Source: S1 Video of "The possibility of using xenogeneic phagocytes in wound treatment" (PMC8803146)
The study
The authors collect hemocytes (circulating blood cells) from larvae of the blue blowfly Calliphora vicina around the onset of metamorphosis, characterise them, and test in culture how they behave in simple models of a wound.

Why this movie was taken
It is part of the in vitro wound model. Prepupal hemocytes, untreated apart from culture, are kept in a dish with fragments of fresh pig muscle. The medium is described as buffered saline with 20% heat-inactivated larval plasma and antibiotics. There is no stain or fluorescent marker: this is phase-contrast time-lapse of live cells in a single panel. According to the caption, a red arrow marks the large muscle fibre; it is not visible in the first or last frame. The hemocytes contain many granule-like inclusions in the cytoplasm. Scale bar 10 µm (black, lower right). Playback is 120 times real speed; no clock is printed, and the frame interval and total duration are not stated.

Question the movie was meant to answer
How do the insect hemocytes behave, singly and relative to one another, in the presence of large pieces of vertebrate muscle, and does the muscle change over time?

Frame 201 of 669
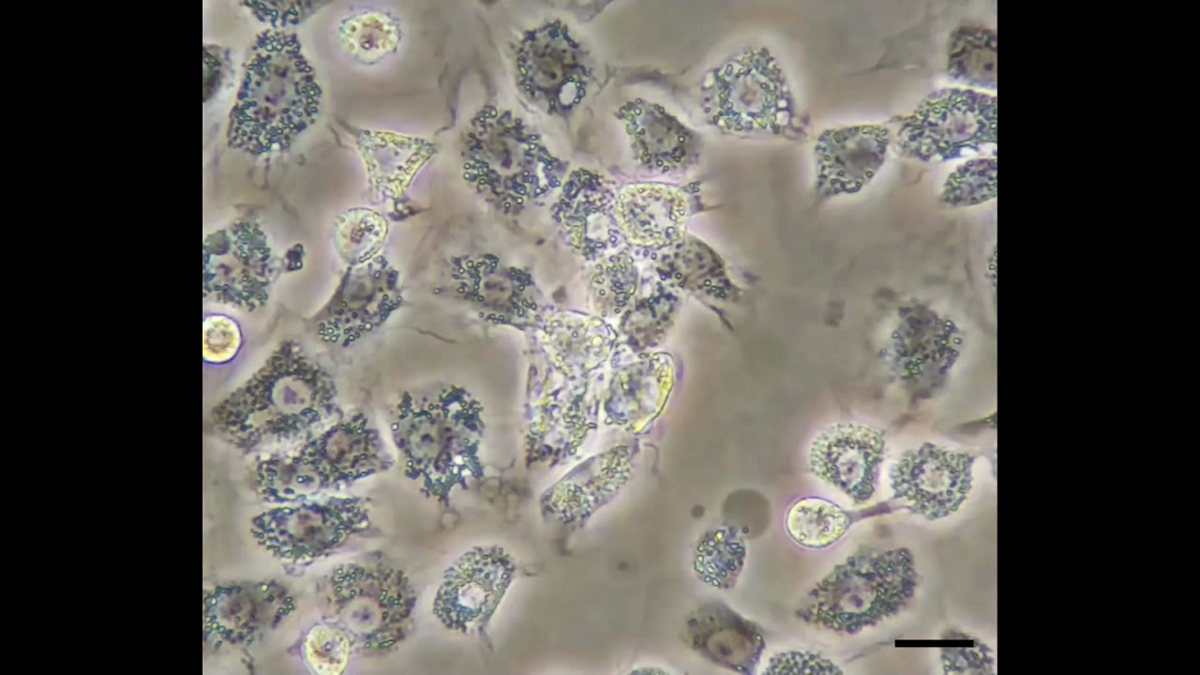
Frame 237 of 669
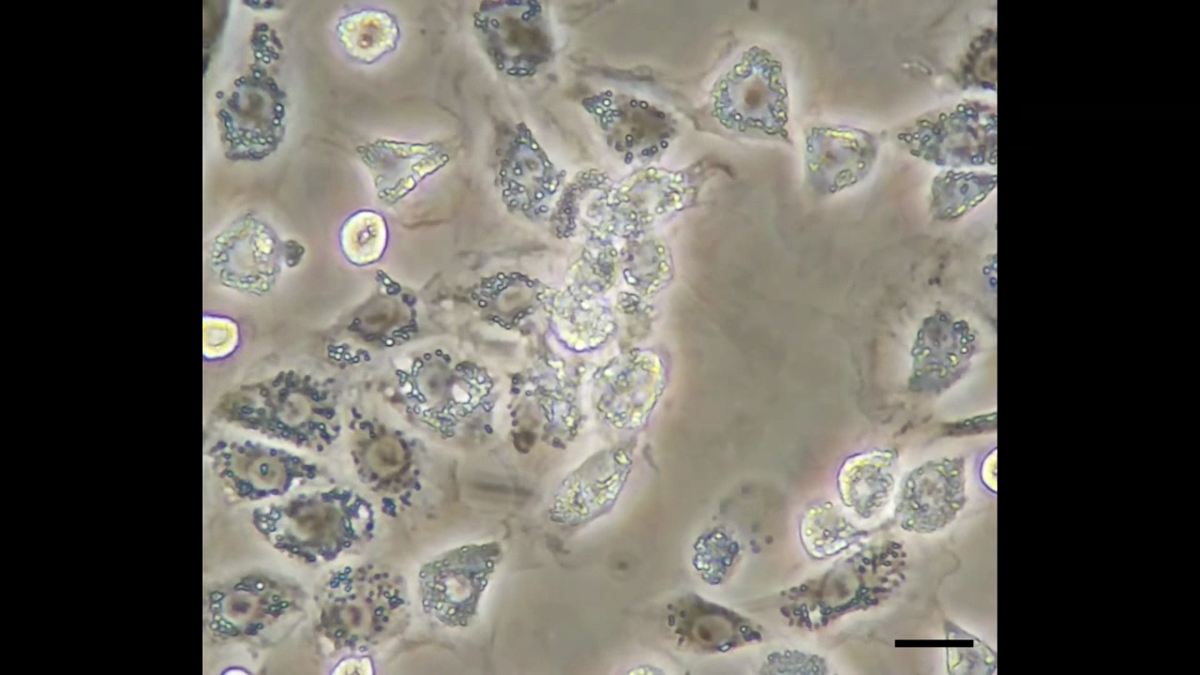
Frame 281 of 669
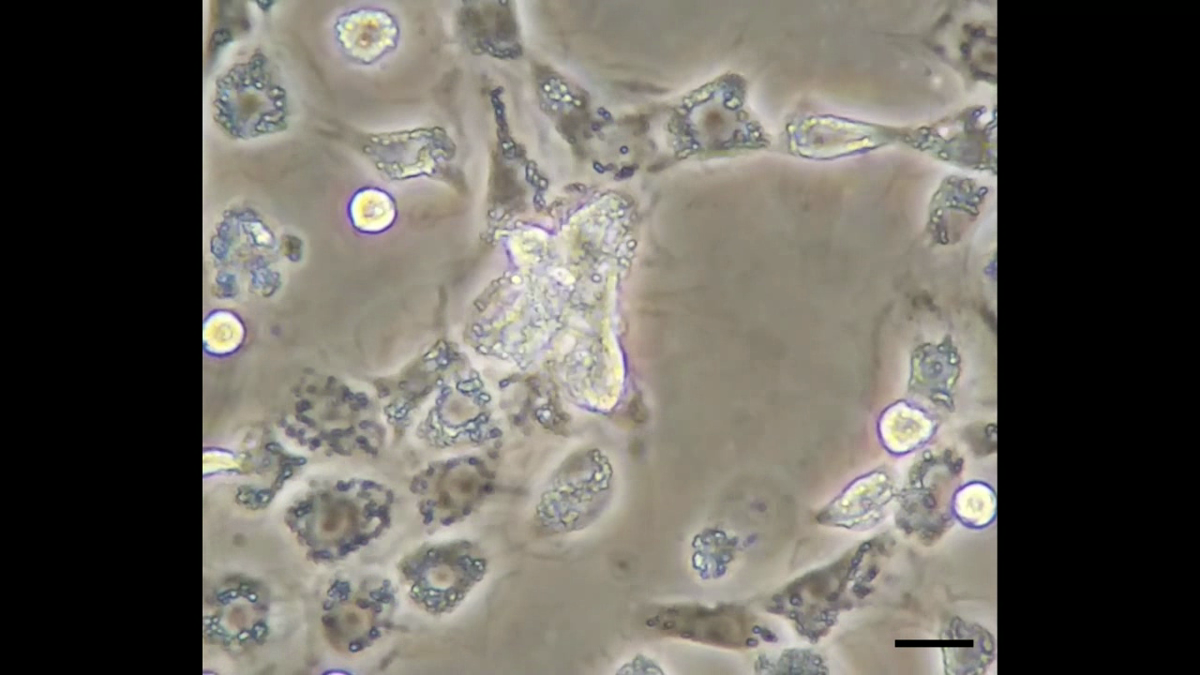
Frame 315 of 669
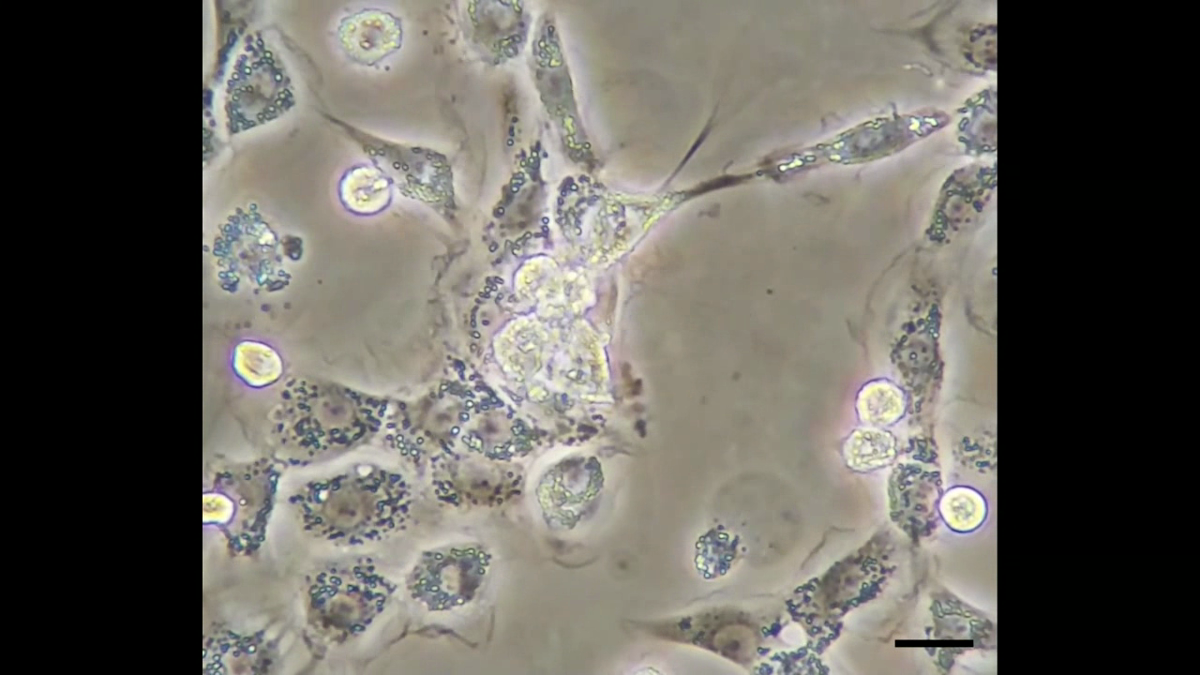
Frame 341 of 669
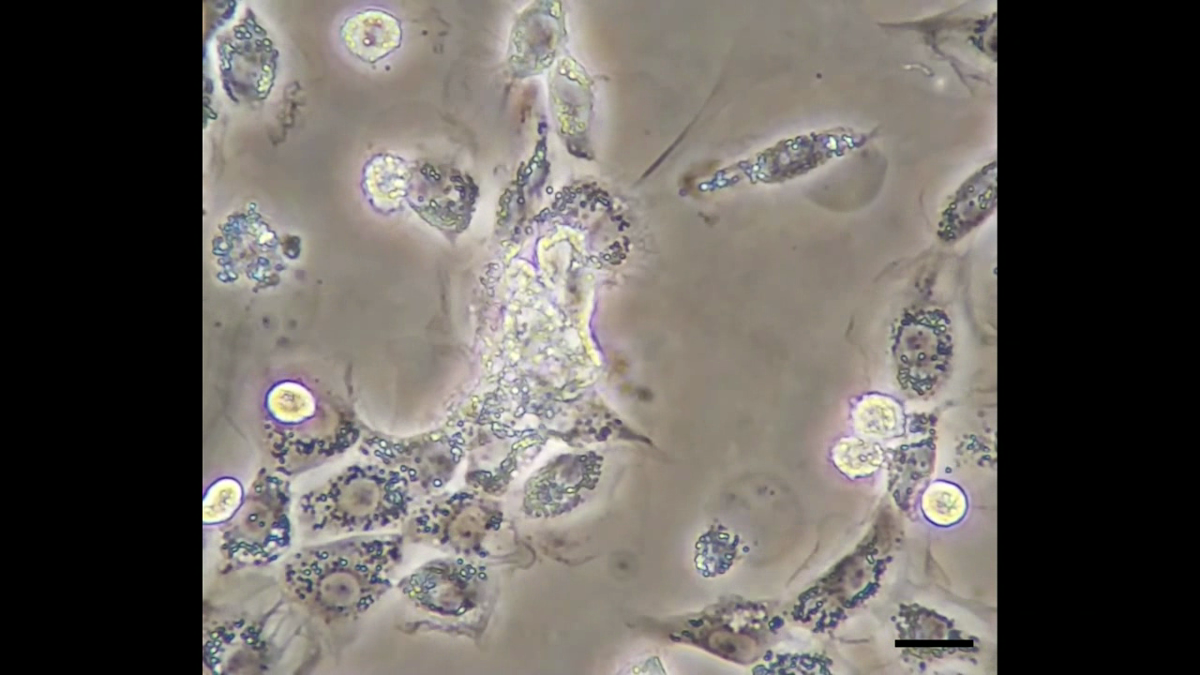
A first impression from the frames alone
Two hemocytes swell into long-lived clear balloons with freely moving specks. Seen: each cell puts out a smooth, granule-free sphere beside a compact granular body. The sphere enlarges and pales over many frames, dark specks inside it change position, and it does not collapse quickly. The second sphere is still faintly visible at the end, about 300 frames later. Another lone cell instead breaks into granule clumps around 249-251 without a visible balloon. Inference: cell swelling has separated from membrane rupture, as if the membrane leaks or is detached from its cortex yet still holds together. Ballooning is known from lytic death in vertebrate phagocytes, but I know of no basis for assuming the same machinery here. The background mentions no cell death, and two lytic forms in one field is unexplained.

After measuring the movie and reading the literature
Dying fly blood cells inflate long-lasting membrane balloons
Two blowfly blood cells in one dish each inflated a single smooth balloon that faded but stayed round for hours with particles moving inside it, apparently while dying, whereas a neighbouring cell fell apart without one.

No dye and no muscle-free dish exist, so death, leak and cause cannot be tested here. What can be tested is the balloon, and it is real in 2 of 2 named cells.

The first cell, to the lower right of the aggregate, pushes out a cap at frame 187. By 189 the cap is a grey sphere and the body has abruptly become bare granules. The sphere grows from 1.6 to about 6 um in radius while its contrast falls from 33% to 3% by frame 265. The second, a spindle cell freed from the upper chain, starts near 325, reaches 8 um, and is still round at the last frame. By the times printed in Fig 5, a frame is about a minute, so the balloons last roughly 4-5.5 and 6 hours (inferred).

In the second balloon, speck density falls from the centre outward and drops about 14-fold at the wall, as for particles roaming a closed sphere. This was not quantified for the first balloon, where one dark body near the edge may have left. Once, a passing cell dragged the second cell; the balloon followed without bursting.

One neighbour rounds, pales and splays into granules with no balloon; another makes small transient blebs. S2 holds one more cell with static spheres, judged by eye because the fit failed.

The likeliest reading is necrotic ballooning: membrane lifts off, water enters, contents dilute. Whether protein also leaks is open. A rough mass estimate falls after frame 211 but not smoothly, and the second balloon ends slightly brighter than its surroundings, which dilution alone does not predict. The first reader's separation of swelling from rupture is half right: neither envelope collapsed, but in 1 of 2 cells the body lost its brightness as the balloon began, so leakage may have come first. The second cell changed gradually.

The paper never mentions this and says viability was unaffected, although Fig 5C and D show the first balloon unlabelled. The nearest paper opened describes persistent balloons on macrophages whose rupture is blocked; single bubbles after UV and cold shock are described as gas. What is left as new is two filmed, measured cases in untreated blowfly cells. Searches saw only titles and abstracts, and older insect work may already describe it. The practical value is a small caveat to the viability statement. Propidium iodide with a membrane dye would settle whether the wall leaks.

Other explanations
(1) Ordinary retracting bleb of a live or apoptotic cell: against it, growth then plateau for hours in 2 of 2; 1 other cell shows small transient blebs for comparison. Probability 0.07; no dye to exclude it.
(2) Regulated lytic death with slow or blocked rupture (pyroptosis/NINJ1-like): same shape as described in macrophages; no molecular test. A subset of the main explanation, ~0.1.
(3) Nuclear 'bubbling death': similar in one bubble per cell at 22 C; differs in being described as gas that pops out after UV/cold shock, while here particles roam inside and the interior nears medium brightness. 0.03.
(4) Triggers (light, starvation, tonicity, muscle, age in culture): none testable; they compete over cause, not over the ballooning.
(5) Debris, focus or compression artefact: rejected; both grow continuously from the cell, and balloon 1 appears in the stills of Fig 5C and D.
(6) Specks moved only by focus or flow: rejected for balloon 2, not measured for balloon 1.

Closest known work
PMC9754625 (opened at its ballooning passages; nearest): pyroptotic macrophages with glycine or without NINJ1 keep ballooned membranes though viability is lost. Same: persistent balloon on a dying phagocyte. Differs: vertebrate, induced, rupture blocked, LDH release suppressed. Left as new: 2 filmed untreated insect cells, with growth, fading and lifetime measured.
PMC4480731 (opened at passages): one nuclear bubble per cell at 4-22 C after UV/cold shock, described as gas.
PMC12779560 (abstract only): ballooned cells in necroptosis without SIGLEC12.
PMC8293990 (abstract only): osmotic swelling and blebbing in pyroptotic astrocytes.
Older work on insect hyaline hemocytes that lyse in vitro is from memory only and was not found by search, so the insect phenomenon may already be in print. No blowfly report was found.

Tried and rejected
The automatic radius fit on the S2 sphere locked onto the radius floor, so its stability is by eye only. The dry-mass proxy is non-monotonic and halo-biased; kept only as a weak hint. Balloon 1 specks late in the movie are swamped by passing cells. One crop was out of field. Speck diffusion was not attempted: about a minute per frame and every second frame kept, so specks cannot be linked. Lower-right cells that become granule clumps at 623-669 overlap others, so they are not counted as balloon-free deaths. The 120x label was not reconciled with the Fig 5 times.

